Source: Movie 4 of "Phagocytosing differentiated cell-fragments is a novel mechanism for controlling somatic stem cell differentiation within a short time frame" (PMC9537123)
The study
The authors ask how human somatic stem cells respond to fragments of dead, differentiated cells, and whether this affects which cell type they become. Muse cells are SSEA-3-positive stem cells sorted from human bone marrow mesenchymal cells.

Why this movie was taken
It repeats, by laser confocal microscopy, an experiment also filmed on another live imaging system. Human Muse cells carrying a lentiviral GATA-4 promoter-mCherry reporter (red if the promoter of this cardiac gene is active) were incubated with fragments of etoposide-killed mouse cardiomyocytes from GFP mice (green). The view is a single panel, with fluorescence over a grey transmitted-light image. Blue is probably Hoechst (nuclei), which the methods state only for related movies. A black arrowhead in the first frame is not explained; it probably marks the cell to follow. No clock or scale bar is visible in the frames supplied; a 15 min interval is given for related movies but not clearly for this one.

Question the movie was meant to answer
How do the Muse cells and the green fragments interact over time, and does the red reporter signal change, and if so when and in which cells?

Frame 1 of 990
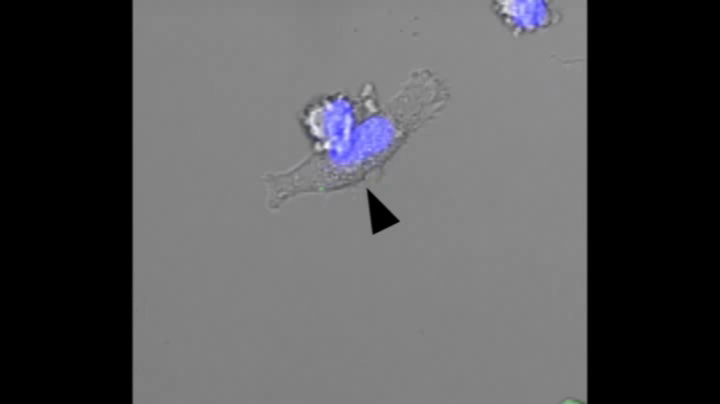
The arrowhead probably marks a living human Muse cell that has attached and spread, with its GATA-4 reporter still silent: the elongated cell has a thin, ruffled lamella at one end, a narrower foot at the other and a smooth oval nucleus, and no mCherry is detectable. Adherent stromal cells like this crawl by pushing out actin-rich lamellae. Many such cells can also engulf debris into phagosomes, where lysosomes normally digest it.

The experiment asks whether debris from dead cardiomyocytes does more than feed the cell, pushing it toward a cardiac fate. GATA-4 is a transcription factor of early heart development, so mCherry would report that its promoter has become active, though not that the cell has become a cardiomyocyte. Because mCherry must be made and must mature, its signal would lag behind promoter activation.

Contact with debris may already have begun, since one tiny GFP-positive speck lies at the cell's margin, but this view cannot tell whether it is inside or stuck to the surface. A larger GFP-positive body lies far off at the field's edge. A rounded, blebbed cell with its own stained nucleus sits against or over the marked cell. It lacks visible GFP, so it could be a poorly attached or dying Muse cell, or a dead cardiomyocyte that has lost its GFP.

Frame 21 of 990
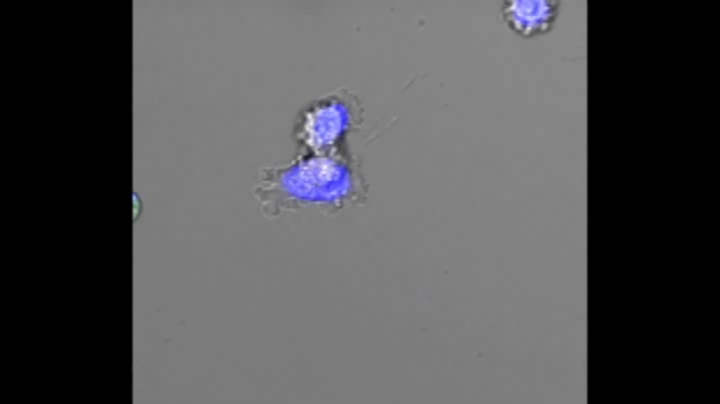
The marked Muse cell has pulled in its long lamella and gathered its body around the narrower foot, as crawling stromal cells do when actomyosin contraction outpaces adhesion at one end. Thin straight strands mark where the lamella lay, probably retraction fibres still stuck to the substrate. The nucleus has shifted toward the foot and turned, while small rounded lobes at the foot suggest the cell is still probing there. This could be a change of direction, a response to the touching cell or partial rounding from stress. The nucleus remains large and oval, which argues against apoptotic collapse.

The rounded cell stays attached, and a thin membrane fringe now borders it. If that fringe is its own, it is probably alive, but it may belong to the Muse cell.

The GFP speck is no longer visible; it may have detached, left focus or been degraded, so uptake is unproven. A GFP-positive body with nuclear stain at the opposite edge is probably loose, drifting debris. GATA-4-mCherry remains undetectable.

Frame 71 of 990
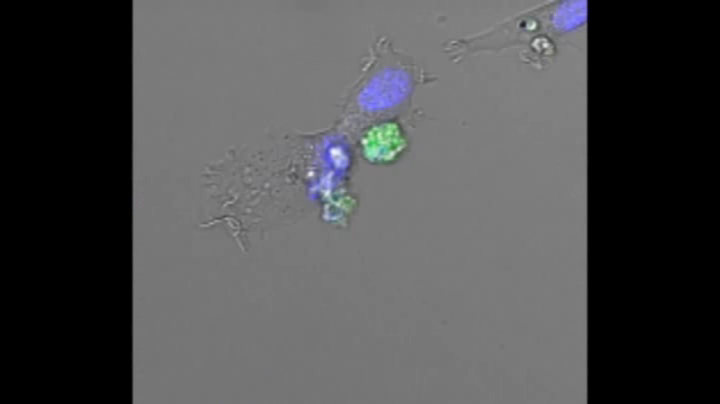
Two living cells are now collecting debris from the dead cardiomyocytes. The rounded neighbour has flattened into a spiky, spread cell with a smooth oval nucleus, so my earlier suggestion that it was dying or dead debris was wrong; it is probably a second Muse cell that had not yet spread. It briefly rounded again before re-spreading, as motile cells do when contraction outpaces adhesion. The marked cell has rebuilt a broad, ruffled lamella, so its earlier retraction was reversible.

A large GFP-positive body arrived early and has stayed between the two cells, still round and about as big as a nucleus, so it is probably tethered rather than engulfed. Smaller fragments, some GFP-positive, cluster over the marked cell's nucleus. There, nuclear stain rings one fragment, which could mean a phagosome denting the nucleus, debris lying on top, or DNA within the debris itself. Uptake is plausible but unproven.

A third cell has spread at the field's edge with particles alongside. GATA-4-mCherry is not clearly detectable, so contact precedes any reporter response.

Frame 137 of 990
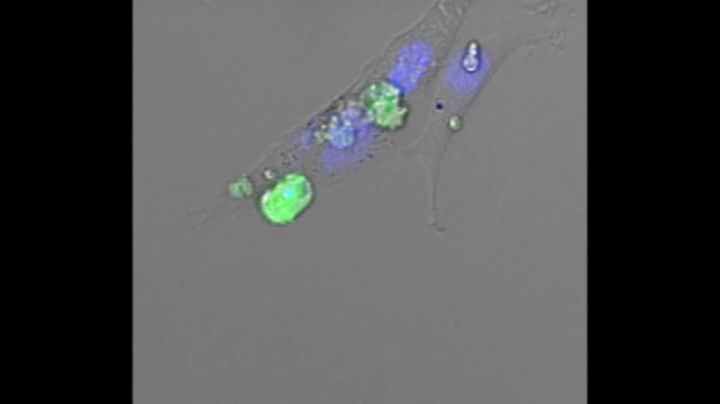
The Muse cells are keeping hold of dead-cardiomyocyte debris as they crawl, so contact has become lasting attachment or partial uptake. The second cell elongates alongside the marked cell, and its large GFP-positive body stays pressed against its nucleus. That body loses about a quarter of its GFP signal within one image early in the interval and then holds steady. A single step like this fits a change of focus or orientation better than gradual leakage or digestion of GFP. The third cell crawls in with particles that shift around and over its nucleus without being left behind.

A second, brighter GFP-positive body joins the marked cell's lamella midway through the interval, then becomes smoother and rounder. The nuclear stain within it suggests it is a largely intact dead cardiomyocyte rather than a small fragment, probably too bulky to engulf quickly.

Beside the marked cell's nucleus lies a small separate stained body, probably debris DNA, although a micronucleus is possible. Fragments still overlie or dent that nucleus, so internalisation remains unproven. GATA-4-mCherry remains undetectable in all three cells.

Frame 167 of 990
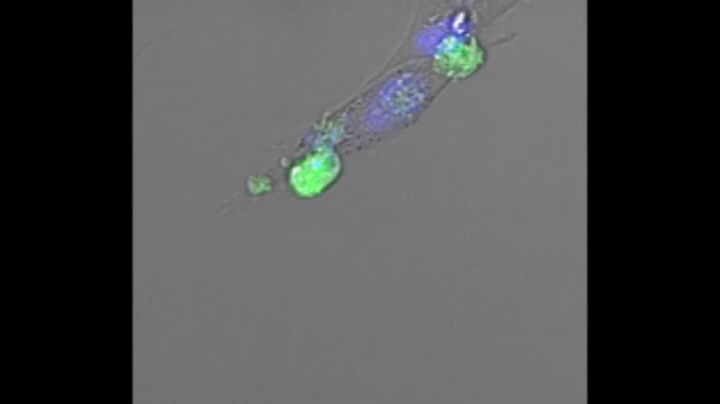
The Muse cells are sorting and moving their dead-cardiomyocyte debris while still holding it, consistent with traction from the actin cytoskeleton or transport inside vesicles. The marked cell's debris splits into two groups: one slides off its nucleus toward the foot, while the other spreads into faintly GFP-positive granules over the nucleus and moves with it. The nucleus is again a smooth oval, so the earlier dent probably came from debris pressing or lying on it. The small separate stained body moves with the GFP-positive debris, making debris DNA likelier than a micronucleus.

The marked cell first extends its foot, then retracts it. The bright GFP-positive body lags behind the advancing nucleus, so the gap between them widens by about a quarter, and it meets the debris because that group slides toward it. It stays whole and bright, so it is probably tethered to the foot rather than carried inward.

The third cell crawls away, and its ring-like particle ends up over the second cell's nucleus, perhaps handed over where the cells overlapped; at least that particle was probably surface-bound. GATA-4-mCherry remains undetectable.

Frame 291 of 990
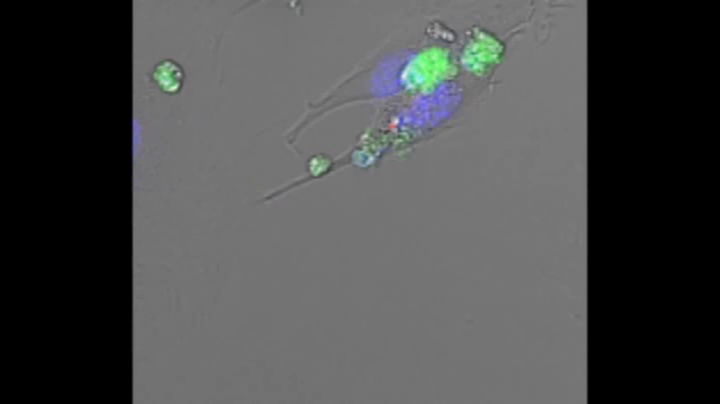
The marked Muse cell gathers its cardiomyocyte debris beside its nucleus, and distinct signal appears in the mCherry channel for the first time. The fine GFP-positive granules leave the nuclear surface and collect on its foot side, as phagosomes moving inward along microtubules would, though surface clearing is possible.

The large bright body is quickly drawn up to the nucleus and then turns from smooth to knobbly, suggesting breakdown while still tethered. The second cell slides alongside until its nucleus also abuts this body, leaving its original GFP-positive body farther from its nucleus. That separation argues against the original body being firmly engulfed there.

A first mCherry-channel speck lies among granules where the cells overlap, near the second nucleus, from about frame 215 to 249. It is about as strong in the nuclear-stain channel as in the mCherry channel, so it looks more like DNA-bearing or autofluorescent debris than reporter. It fades out by about frame 270. A second speck, almost purely in the mCherry channel, appears beside the marked nucleus in the last image. Untargeted mCherry would normally fill the cytoplasm, so this point could be acid-resistant mCherry in lysosomes or autofluorescent debris. GATA-4 promoter activation is possible but unproven.

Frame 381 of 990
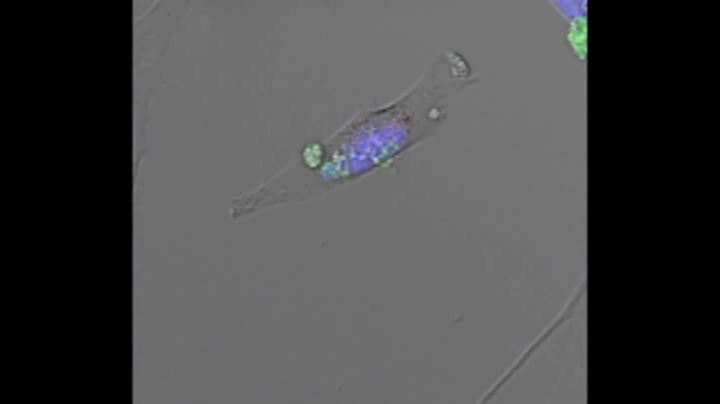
The two Muse cells crowd together and then part, and the mCherry-channel signal flares and then fades almost completely. It stays with the marked cell, so it probably belongs there rather than to its neighbour. The single speck gives way to several brighter specks with a faint haze between the nuclei, peaking around frame 315 at about seven times the starting signal. By about frame 365 only faint scattered dots remain in a granular zone along the nucleus, away from most of the GFP-positive debris. That zone could be rich in lysosomes and late endosomes. Because mCherry is a long-lived protein, so fast a fall probably means vesicles dispersed or left the optical section as the cell relaxed and flattened, rather than loss of reporter. Promoter activation remains unproven; autofluorescent lysosomal contents are an alternative.

The marked cell retracts and then re-extends its foot, while fine GFP-positive granules spread back over the nucleus and travel with it, making uptake or firm attachment likelier. A small GFP-positive ball falls slightly behind and rejoins, as a surface-tethered fragment might. The departing neighbour carries away a large GFP-positive body, consistent with external attachment. Passing cells, including one bearing debris, show no evident mCherry.

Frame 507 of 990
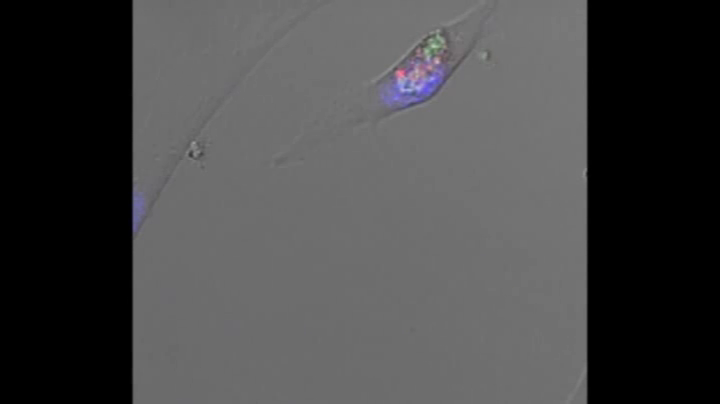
The marked Muse cell probably now holds its fine cardiomyocyte debris inside vesicles, and its mCherry-channel signal has recovered to about the height of its earlier flare. As the cell crawls, the GFP-positive granules clear from over the nucleus and line up in the granular zone behind it. The small GFP-positive ball slips onto the trailing process and is lost, as expected of a surface-tethered fragment. The trailing process retracts. Then, rather abruptly, the nucleus and debris exchange ends and a faint process lies on the nuclear side, consistent with the cell reversing polarity and repositioning its organelles together.

The mCherry-channel specks travel with this granule cluster, fade to a dim patch around frames 449–465, then reappear brighter and more numerous over and beside the nucleus from about frame 490. This could reflect reporter accumulating in lysosomes, but autofluorescent digestion products or a focus change could also explain it. The signal still does not fill the cytoplasm, so GATA-4 promoter activation remains unproven. A newly arrived cell shows no evident mCherry.

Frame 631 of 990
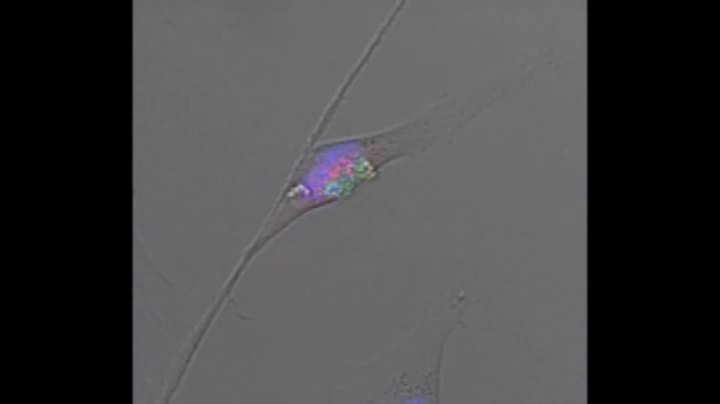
The marked Muse cell's mCherry-channel signal becomes much stronger for a time and ends moderately above where it began, making GATA-4 promoter activation more plausible but not proven. The cell crawls onto its neighbour, packs against that cell's drawn-out process and then spreads a fresh lamella away from it. As it packs, scattered specks become a dense band between debris and nucleus, peaking around frame 575, just past midway, at roughly four times the starting signal. As the cell spreads again, the signal falls by about two thirds and returns to many dots, so crowding and thickness probably shape its brightness as much as reporter content does. A faint haze now tints cytoplasm near both ends of the cell body, as soluble reporter would. Passing cells, including one with non-GFP granules, stay negative, but they do not control for autofluorescence from digested GFP debris.

GFP-positive rings carrying nuclear stain shuttle over the nucleus and off it again, suggesting phagosomes holding cardiomyocyte DNA. Yet some fragments briefly jut beyond the cell's rear, so my earlier suggestion of vesicles cannot apply to all the debris. A non-GFP particle now abuts the nucleus, possibly acquired from the neighbour.

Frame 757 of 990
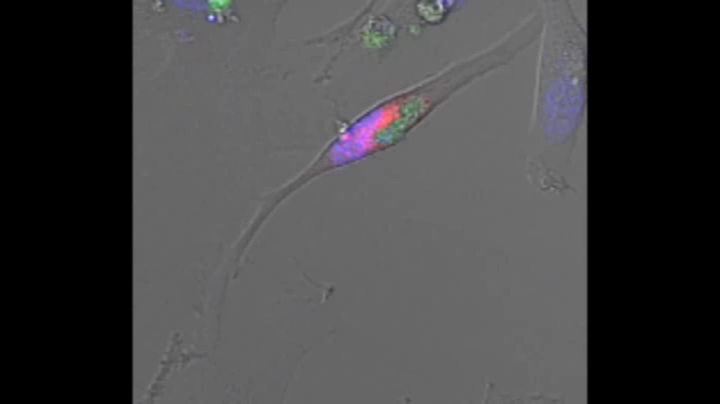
The marked Muse cell probably has an active GATA-4 promoter now: its mCherry-channel signal rises about threefold early in the interval, dips by about a third around frame 709, then recovers to its highest level so far, as a dense band beside and over the nucleus. This persistence makes a passing focus change less likely. Yet the band is still patchy, and the long processes are barely labelled, so reporter held in lysosomes or autofluorescent digestion products remain possible. A passing cell shows no evident mCherry. A newly arrived cell beside a bright GFP-positive body has one tiny mCherry-channel speck near its nucleus in the last images. That speck is about as strong in the nuclear-stain channel, so it is more likely debris or autofluorescence than reporter.

The marked cell separates from its neighbour's withdrawing process and becomes a smooth spindle. Its GFP-positive debris, some still carrying nuclear stain, lines up alongside the mCherry band, mostly within the cell's outline, which favours internalisation. The non-GFP particle leaves with this cell, then slides along the nucleus to jut beyond the cell's margin, so it is probably surface-bound.

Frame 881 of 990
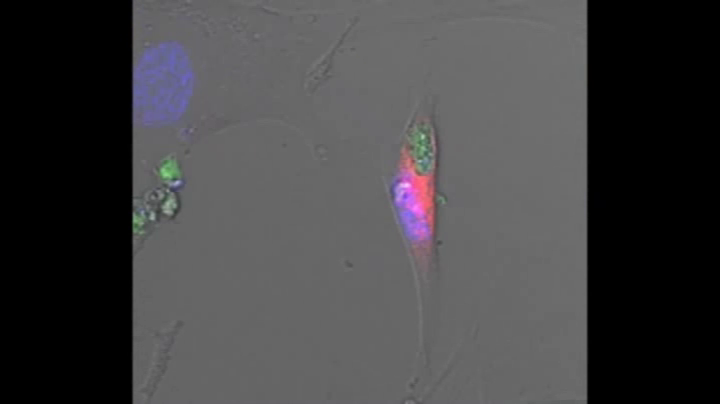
The marked Muse cell now makes its strongest case for an active GATA-4 promoter, because its mCherry signal fills cytoplasm rather than only patches. It dips around frame 869, then rises to its highest level yet. The band between nucleus and debris becomes broad and nearly continuous, then reaches around the debris and, by the end, tapers into the base of the long trailing process. Soluble reporter would spread this way, although it should also enter the nucleus, which often looks relatively dim. Dense vesicles or autofluorescence thus remain possible.

The GFP-positive debris separates from the nucleus and packs into a smooth oval that travels and turns with the cell, surrounded by mCherry-positive cytoplasm. This strongly favours a large phagosome or tight phagosome cluster. Pale, partly ring-shaped material moves over the nucleus, while a small fragment juts from the cell's side, so some debris probably remains external.

The neighbour carrying a bright GFP-positive body keeps a single mCherry-channel speck, visible on and off until about frame 849, without spreading through its cytoplasm. The speck also carries nuclear-stain signal, which favours debris or autofluorescence over early reporter. Other passing cells remain negative.

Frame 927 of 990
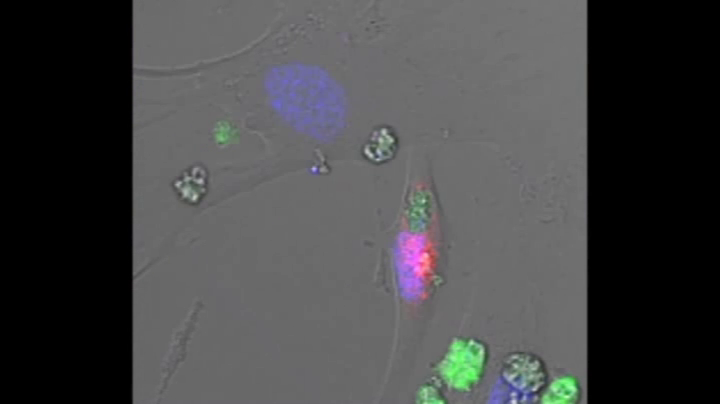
The marked Muse cell keeps its mCherry signal while its contents repack: the GFP-positive oval moves up against the nucleus again, staying whole inside the cell's outline, which supports a phagosome cluster. The mCherry first extends farther over the nucleus. Around frame 915 it drops by more than a third, becomes granular and concentrates on one side, while fading around the debris and at the base of the trailing process. In the last image most of the lost brightness is back, still granular. Changes this quick probably reflect focus and vesicle position rather than reporter turnover. The granularity weakens my earlier case for soluble reporter filling the cytoplasm. GATA-4 promoter activation remains probable, but much of the signal may sit in perinuclear vesicles, and autofluorescence is not excluded.

The pale material juts past the cell's margin, slides along the nucleus to its far end and is then no longer distinct, so it was probably surface-bound and perhaps shed.

A broad, large-nucleated neighbour advances, briefly reaching the marked cell with a thin process. Its GFP-positive bodies shift independently, and one becomes dimmer and more diffuse. It shows no sustained mCherry, so debris contact alone does not produce the signal in every cell.

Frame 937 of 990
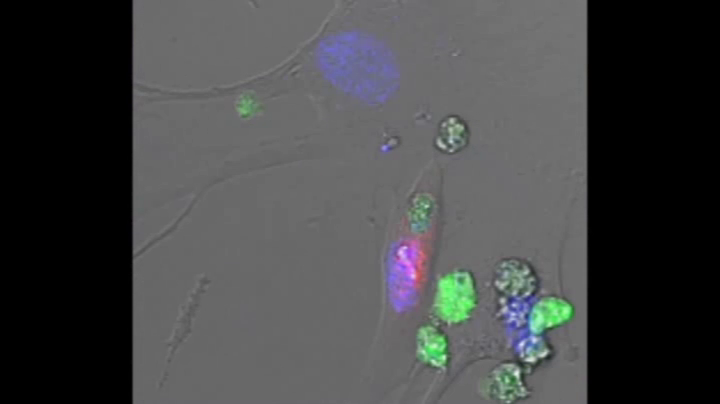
A third, heavily loaded cell is bringing dead-cardiomyocyte debris to the marked Muse cell, and two bright GFP-positive bodies end up close beside it. The newcomer's nucleus comes into view among the bodies, ragged where they overlie it. It shows no evident mCherry despite this large load, so debris contact alone again seems insufficient, although its contact history is unknown.

In the marked cell, a small fragment that jutted from its side becomes rod-like, and pale, ring-like material then lies over the nucleus. If these are the same fragment, it probably slid over the cell surface, though late uptake is possible. The GFP-positive oval stays whole and separates slightly from the nucleus, as a phagosome cluster might. The mCherry ends narrower and dimmer beside the nucleus, within its earlier fluctuations, so this need not mean that the GATA-4 promoter has shut down.

The broad neighbour crawls past with most of its debris, but one body disappears early, consistent with loose surface attachment.

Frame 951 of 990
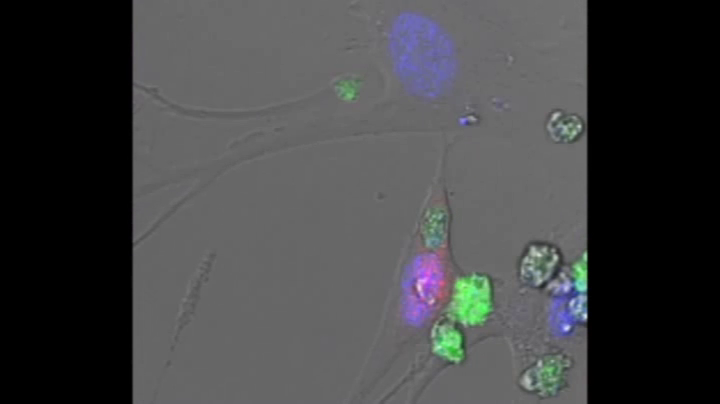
The heavily loaded newcomer crawls off again but leaves two bright GFP-positive bodies beside the marked Muse cell, so debris may be changing hands. Its nucleus draws away with the rest of its load, while the larger body comes to abut the marked cell, whose margin flares toward it as if adhering or pulling. Transfer is not proven, because the newcomer's thin, granular cytoplasm still reaches these bodies. It still shows no evident mCherry.

The marked cell moves away from the broad neighbour as that cell crawls past, and its process thins to a thread ending at the neighbour's edge, probably a trailing tail still stuck there. Its nucleus broadens slightly while keeping its length. The GFP-positive oval travels intact within the narrowing cell body, further supporting internalisation.

The mCherry loses its narrow bright band and spreads more evenly over the nucleus and around the oval, with little change in its total. That favours some soluble reporter again, though vesicles could have redistributed. A brief bright point beside the pale ring may be autofluorescent debris.

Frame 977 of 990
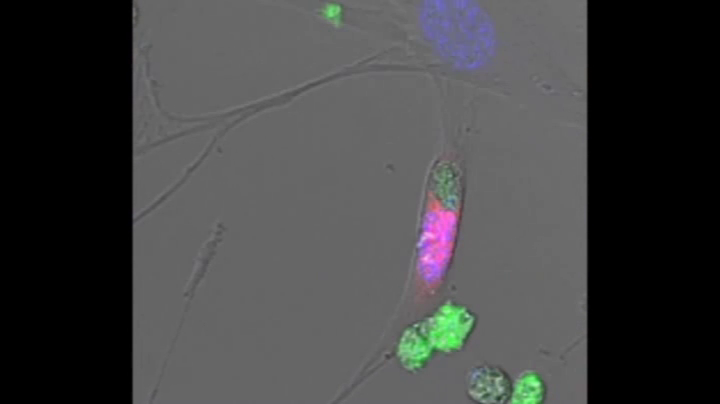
The marked Muse cell's mCherry signal becomes stronger and covers most of the nucleus, extending into cytoplasm at both nuclear ends, which further supports an active GATA-4 promoter. Soluble mCherry can enter the nucleus, but this view cannot separate that from reporter in cytoplasm above or below it. The cell also narrows into a compact spindle, so extra thickness probably adds to the brightening. The GFP-positive oval keeps its place and shape at one end of the nucleus and stays largely free of mCherry, as enclosed phagosome contents would.

The larger bright body stays against the marked cell as the loaded newcomer's nucleus leaves view, then separates late together with its smaller partner. The suggested handover of debris therefore looks like brief adhesion rather than uptake, although both bodies remain near a thin process. The pale material shifts to the nuclear margin, consistent with surface attachment. The broad neighbour gathers its edge into slender processes and remains mCherry-negative.

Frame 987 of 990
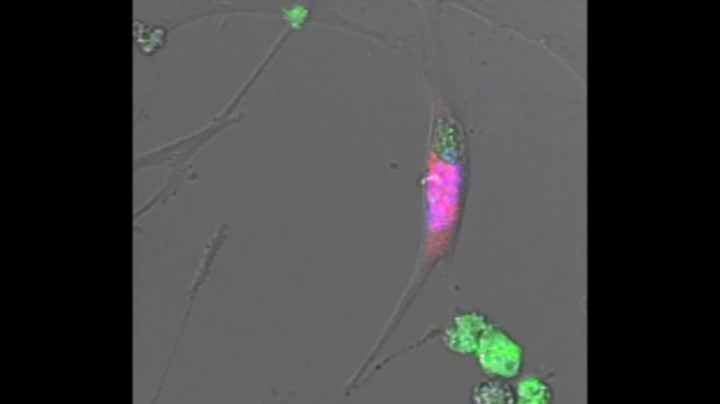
The marked Muse cell ends the movie with mCherry over almost its whole nucleus and a smooth haze tapering into cytoplasm on both sides. This gradient looks more like soluble reporter than separate vesicles, so an active GATA-4 promoter remains the best reading, though autofluorescence is not excluded. The haze first reaches into the trailing process, then draws back as the cell body advances and the process thins to a slender tail.

The GFP-positive oval travels with the nucleus, keeping its stained spot, probably cardiomyocyte DNA. Its GFP is dimmer than in the bright loose bodies, consistent with acid quenching or digestion in phagosomes, though one loose body is also dim. The pale material hooks out past the cell margin, so it is probably surface-bound.

The two bright bodies pivot and fall behind, so contact with the marked cell brought no uptake of either. They hang on a thin beaded thread, which could be drawn from the marked cell's tail or left by the departed newcomer. The broad neighbour's nucleus leaves view, still mCherry-negative. Uptake probably preceded sustained reporter signal here, but this sequence alone cannot prove causation.

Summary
Adherent Muse cells crawl by extending and retracting actin-rich processes, and they collect dead-cardiomyocyte debris as they go. Times are frame numbers because the interval is uncertain; each image is held for about five frames, giving about 195 images. At frame 1 the marked cell shows no mCherry and only a tiny GFP-positive speck at its margin. By frames 71–167 it holds granular debris over and beside its nucleus, while large GFP-positive bodies stay tethered outside. Loose pieces detach or are carried off by neighbours, but the fine debris keeps travelling with the cell. By frame 881 this debris is a compact oval surrounded by mCherry-positive cytoplasm, probably a phagosome cluster, and it stays whole through frame 987.

The mCherry channel rises in waves. A speck at frames 215–249 is equally strong in the nuclear-stain channel, so it is probably not reporter. Specks beside the marked nucleus begin at 291, flare around 315 and nearly vanish by 365. Signal returns from about 490, peaks near 575, falls by two thirds by 629, then triples by 655. It stays strong afterwards with dips of a third or more, and is highest at 975–987, covering the nucleus and grading into cytoplasm. The simplest reading is uptake followed by GATA-4 promoter activation, but vesicular reporter or autofluorescent digestion products could contribute.

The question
The movie answers this partly. The fragments first attach to the marked Muse cell, and some are probably engulfed: they travel with its nucleus from frame 167 and sit within its outline from 881 to 987. Other bodies only adhere. The reporter channel changes from undetectable through frame 167 to transient specks by 291–345 and sustained signal from about 490. Sustained signal appears only in the marked cell; one neighbour carries a single speck on and off at 749–849, also present in the nuclear-stain channel. In the companion film of this experiment on another system, signal brightens diffusely in at least three cells amid debris. Debris contact therefore precedes the reporter here, but one followed cell, without a debris-free or autofluorescence control in view, cannot show that debris caused promoter activation or that the cell became cardiac.

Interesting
First, debris-bearing neighbours lack sustained mCherry, including the heavily loaded newcomer (frames 927–951). Internalisation or contact time, rather than load, may matter, or the reporter vector may be missing. I am fairly sure of the difference, not its cause. Tracking many cells with a constitutive vector marker and pH-sensitive debris, with and without uptake inhibitors, would test this.

Second, the debris oval keeps dim GFP and a stained spot, probably cardiomyocyte DNA, through frame 987. Digestion may be slow, leaving time for cardiomyocyte molecules to escape into cytoplasm. Retention is likely; escape is speculation. Lysosome markers, galectin-3 as a membrane-damage sensor and mouse-specific DNA or protein probes would test it.

Third, the mCherry-channel signal begins as specks that come and go and later looks diffuse. mCherry resists acid quenching and stays fluorescent in lysosomes (PMC3931630), and macrophages fed photoreceptor debris become autofluorescent (PMC3265176), so lysosomal reporter or autofluorescence may come first, with soluble reporter later. The dips are too quick for loss of a stable protein and probably reflect focus and cell shape. I am moderately sure of the pattern. Spectral imaging, full-depth stacks, reporter-free Muse cells fed the same debris, lysosome co-staining and GATA-4 RNA detection would separate these.

